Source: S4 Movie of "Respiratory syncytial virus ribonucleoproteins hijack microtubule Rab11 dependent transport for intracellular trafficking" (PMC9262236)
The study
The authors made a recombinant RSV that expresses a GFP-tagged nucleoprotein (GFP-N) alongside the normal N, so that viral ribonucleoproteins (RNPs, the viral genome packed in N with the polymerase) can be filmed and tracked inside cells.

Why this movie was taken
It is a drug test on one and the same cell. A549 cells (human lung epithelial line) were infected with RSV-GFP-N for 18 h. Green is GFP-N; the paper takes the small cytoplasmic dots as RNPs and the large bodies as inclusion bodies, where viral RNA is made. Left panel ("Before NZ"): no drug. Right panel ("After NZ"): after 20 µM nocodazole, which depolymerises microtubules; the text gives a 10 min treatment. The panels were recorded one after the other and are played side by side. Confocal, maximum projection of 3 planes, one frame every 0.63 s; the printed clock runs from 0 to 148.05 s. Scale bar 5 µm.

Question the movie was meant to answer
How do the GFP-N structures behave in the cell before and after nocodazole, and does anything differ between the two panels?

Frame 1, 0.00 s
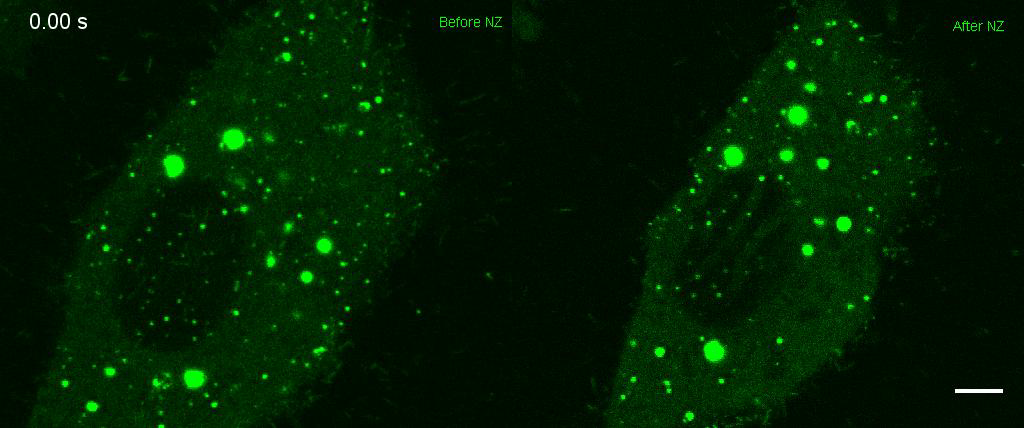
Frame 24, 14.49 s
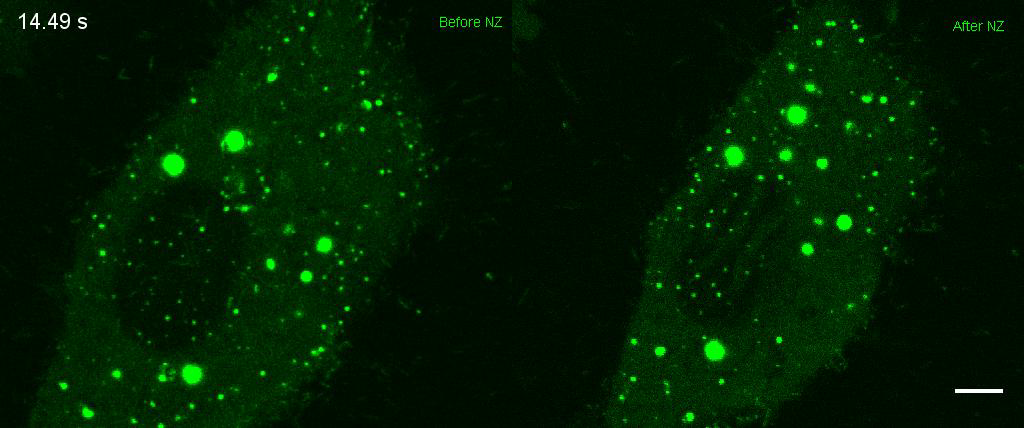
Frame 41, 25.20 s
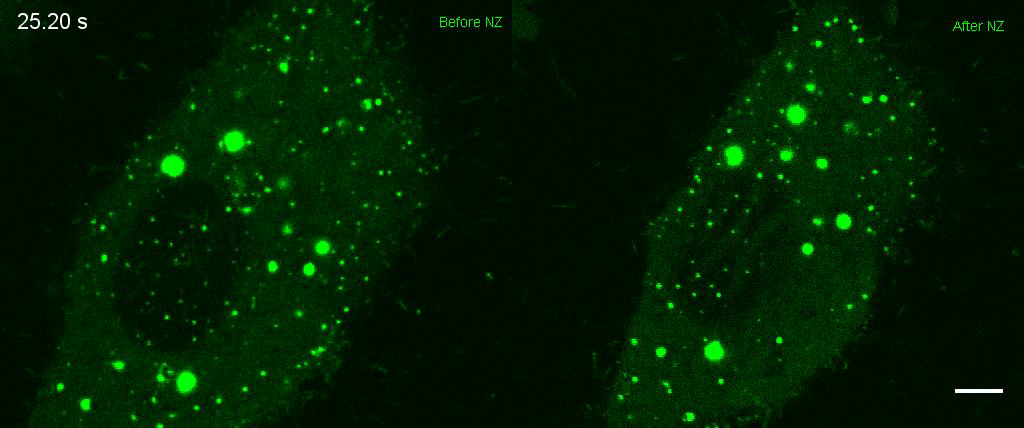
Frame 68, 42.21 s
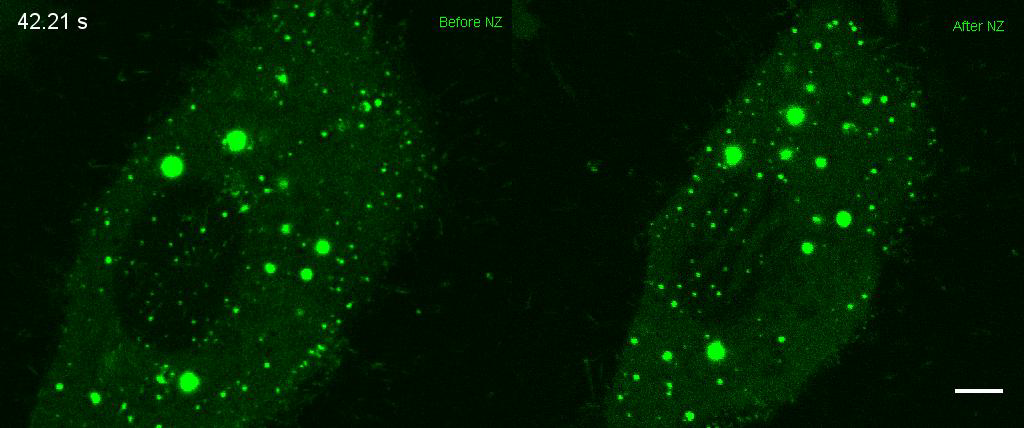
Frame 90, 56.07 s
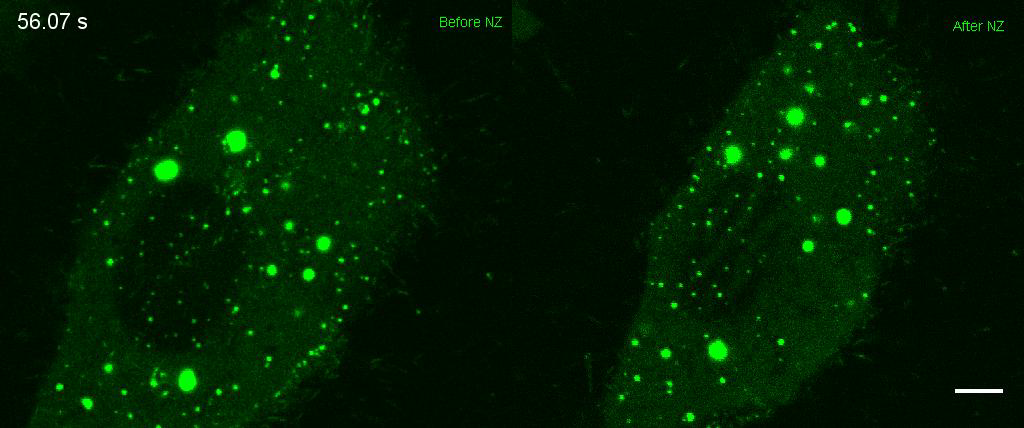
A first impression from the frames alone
Parallel linear striations cross the nuclear region after nocodazole but are not obvious before it. In the after panel several faint, roughly parallel lines, some studded with dots, run obliquely along the long axis of the nucleus in most sampled frames. Before the drug the same region looks smooth apart from scattered dots and a few very short rods. The notes do not explain the lines. Inference: nocodazole-driven contraction could wrinkle the nuclear envelope so that GFP-N haze and dots fill the grooves. The lines could also be actin cap bundles, or virus filaments lying on the cell surface. If they are folds or actin, the drug changes cell mechanics as well as removing tracks, which matters for reading the transport block. A shifted focal plane showing another surface is the main alternative.

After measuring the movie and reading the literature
Parallel stripes cross one nucleus after nocodazole
In one virus-infected lung cell, a few broad, lasting stripes of cytoplasm-like glow lie across the nucleus in the recording made after a microtubule-dissolving drug but not in the earlier one; they look like creases in the nucleus, but a change in focus height could also have revealed them and the drug's role is untested.

What cannot be settled comes first: this is one cell, without an envelope label, z-stack or vehicle pair, and the repeat test went against a general effect. Parallel stripes appear in 1 of 3 nocodazole-treated cells and 0 of 4 undrugged or control cells.

The stripes themselves are real. Time-averaged, the After nucleus carries three to four oblique bands in each third of the movie; the Before nucleus has only dots and short rods. Two bands are strong, about 2.7 µm apart, the clearest about 1 µm wide. They reach 37 grey levels, near the cytoplasm (41), and the deep troughs sit at 23-24, near the nucleus before drug (22); one trough stays at 30. Orientation coherence is about 0.5 after and 0.05 before, and the bands hold position for 148 s. The claim that dots stud them failed (p=0.22).

GFP-N fills cytoplasm and is low in the nucleus, so the bands are best read as cytoplasm in grooves of the nuclear envelope. That is inference. Virus filaments in the Before panel and the DMSO movie are thinner, shorter and randomly oriented.

Whether they formed between recordings is open. The fitted cell width falls from 29.5 to 23.5 µm, and the cell edge and nucleus move inward relative to two extracellular landmarks, which suits a slack envelope folding. Against this, the cell was already narrowing slightly before drug, the landmarks are about half as bright after the pause with little change in width, outside filaments lose contrast, and the nucleus as a whole looks brighter. A different focal height could have exposed existing grooves.

Drug causation is weaker still. The cell at the same dose and time (S9) has a smooth nucleus; S7 has one groove-like line in a lobed nucleus; the cytochalasin cell has none.

The passages and Figures 3, 4, 6, S1 and S3 of the source paper do not mention or show this. The nearest paper opened, PMC13650492, shows wrinkles within minutes of cell rounding but none from nocodazole alone; PMC10076026 agrees on nocodazole. RSV raises RhoA-dependent stress fibres, so an infection-primed response is conceivable but untested.

Verdict: observation confirmed in one cell; fold reading favoured; contraction and drug causation unproven. Test: z-stacks of infected and mock cells with a lamin label, before and after nocodazole or DMSO, with and without Y-27632.

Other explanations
1) Pre-existing grooves revealed by a different focal height, about 45%. FOR: landmark dots drop from 64 and 84 to 39 and 36 grey levels between recordings, a step beyond the slow loss within Before (79 to 64, 96 to 84); outside-filament contrast falls (p99 2.86 to 1.71); nuclear/cytoplasm ratio rises. AGAINST: landmark widths hardly change (5.2 to 5.6, 3.7 to 3.3 px); thin rods sharp over the Before nucleus suggest its planes were already near one surface, though which is unknown; bands persist as two upper inclusion bodies fade (seen by eye). Bleaching or filament loss may also explain the dimming.
2) Grooves pressed by actin bundles (a cause of folding, not exclusive), about 35% of the fold reading. FOR: straight, parallel, roughly 14 deg off the fitted cell axis and 21 deg off the nuclear axis. AGAINST: no actin label; whether actin lies in the grooves is unknown.
3) Virus filaments, about 5%: those over the S4 Before and S6 nuclei are thinner, shorter and randomly oriented.
4) Light, time or vehicle effect rather than nocodazole, about 15%; no vehicle pair exists. The cytochalasin D cell changed shape without stripes (1 cell).
5) Compression or display artefact, below 2%: oblique, persistent, absent in the adjacent panel of the same file.
Rivals overlap and do not sum to 100%.

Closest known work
NEAREST OPENED: PMC13650492 (passages): nuclear wrinkles in MCF10A/RPE1 as passive folding; 15 min of trypsin rounding, or latrunculin, induces them. SAME: folds within minutes as spread shape is lost. DIFFERS: 2 µM nocodazole for 30 min did NOT induce wrinkles; other cell types, no infection. LEFT AS NEW: only parallel stripes in one RSV-infected A549 cell after 20 µM nocodazole.
PMC10076026 (passages): nocodazole alone left nuclear shape unchanged on rigid glass and rescued invaginations made by lowering contractility; against a simple 'nocodazole folds nuclei' rule.
PMC8321853 (passages): RSV raises RhoA-dependent stress fibres and adhesions. No nuclear shape, no nocodazole in passages read.
Abstracts only: PMC4678118 (contractile stress fibres deform nuclei after ADF/cofilin loss); PMC2705188 and PMC7399486 (microtubule loss raises RhoA activity); PMC5730574 (apical actin cables and nuclear shape).

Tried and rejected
Dots preferring stripes: first count (10-12 of 15-17 dots on ridges covering about 27% of the area) looked strong, but dots inflate the ridge map; the dot-free flank test gave p=0.22.
Ridge-map correlation as proof of persistence: dropped, since Before scores as high.
Ridge score across movies: not specific; lobe edges and rods in S6, S7 and S10 score high, so nuclei were judged by eye too.
Registration by background cross-correlation: best r=0.07; replaced by two landmark dots.
Automatic scale-bar detection failed.
Virus filaments as the stripes: rejected on width and orientation.

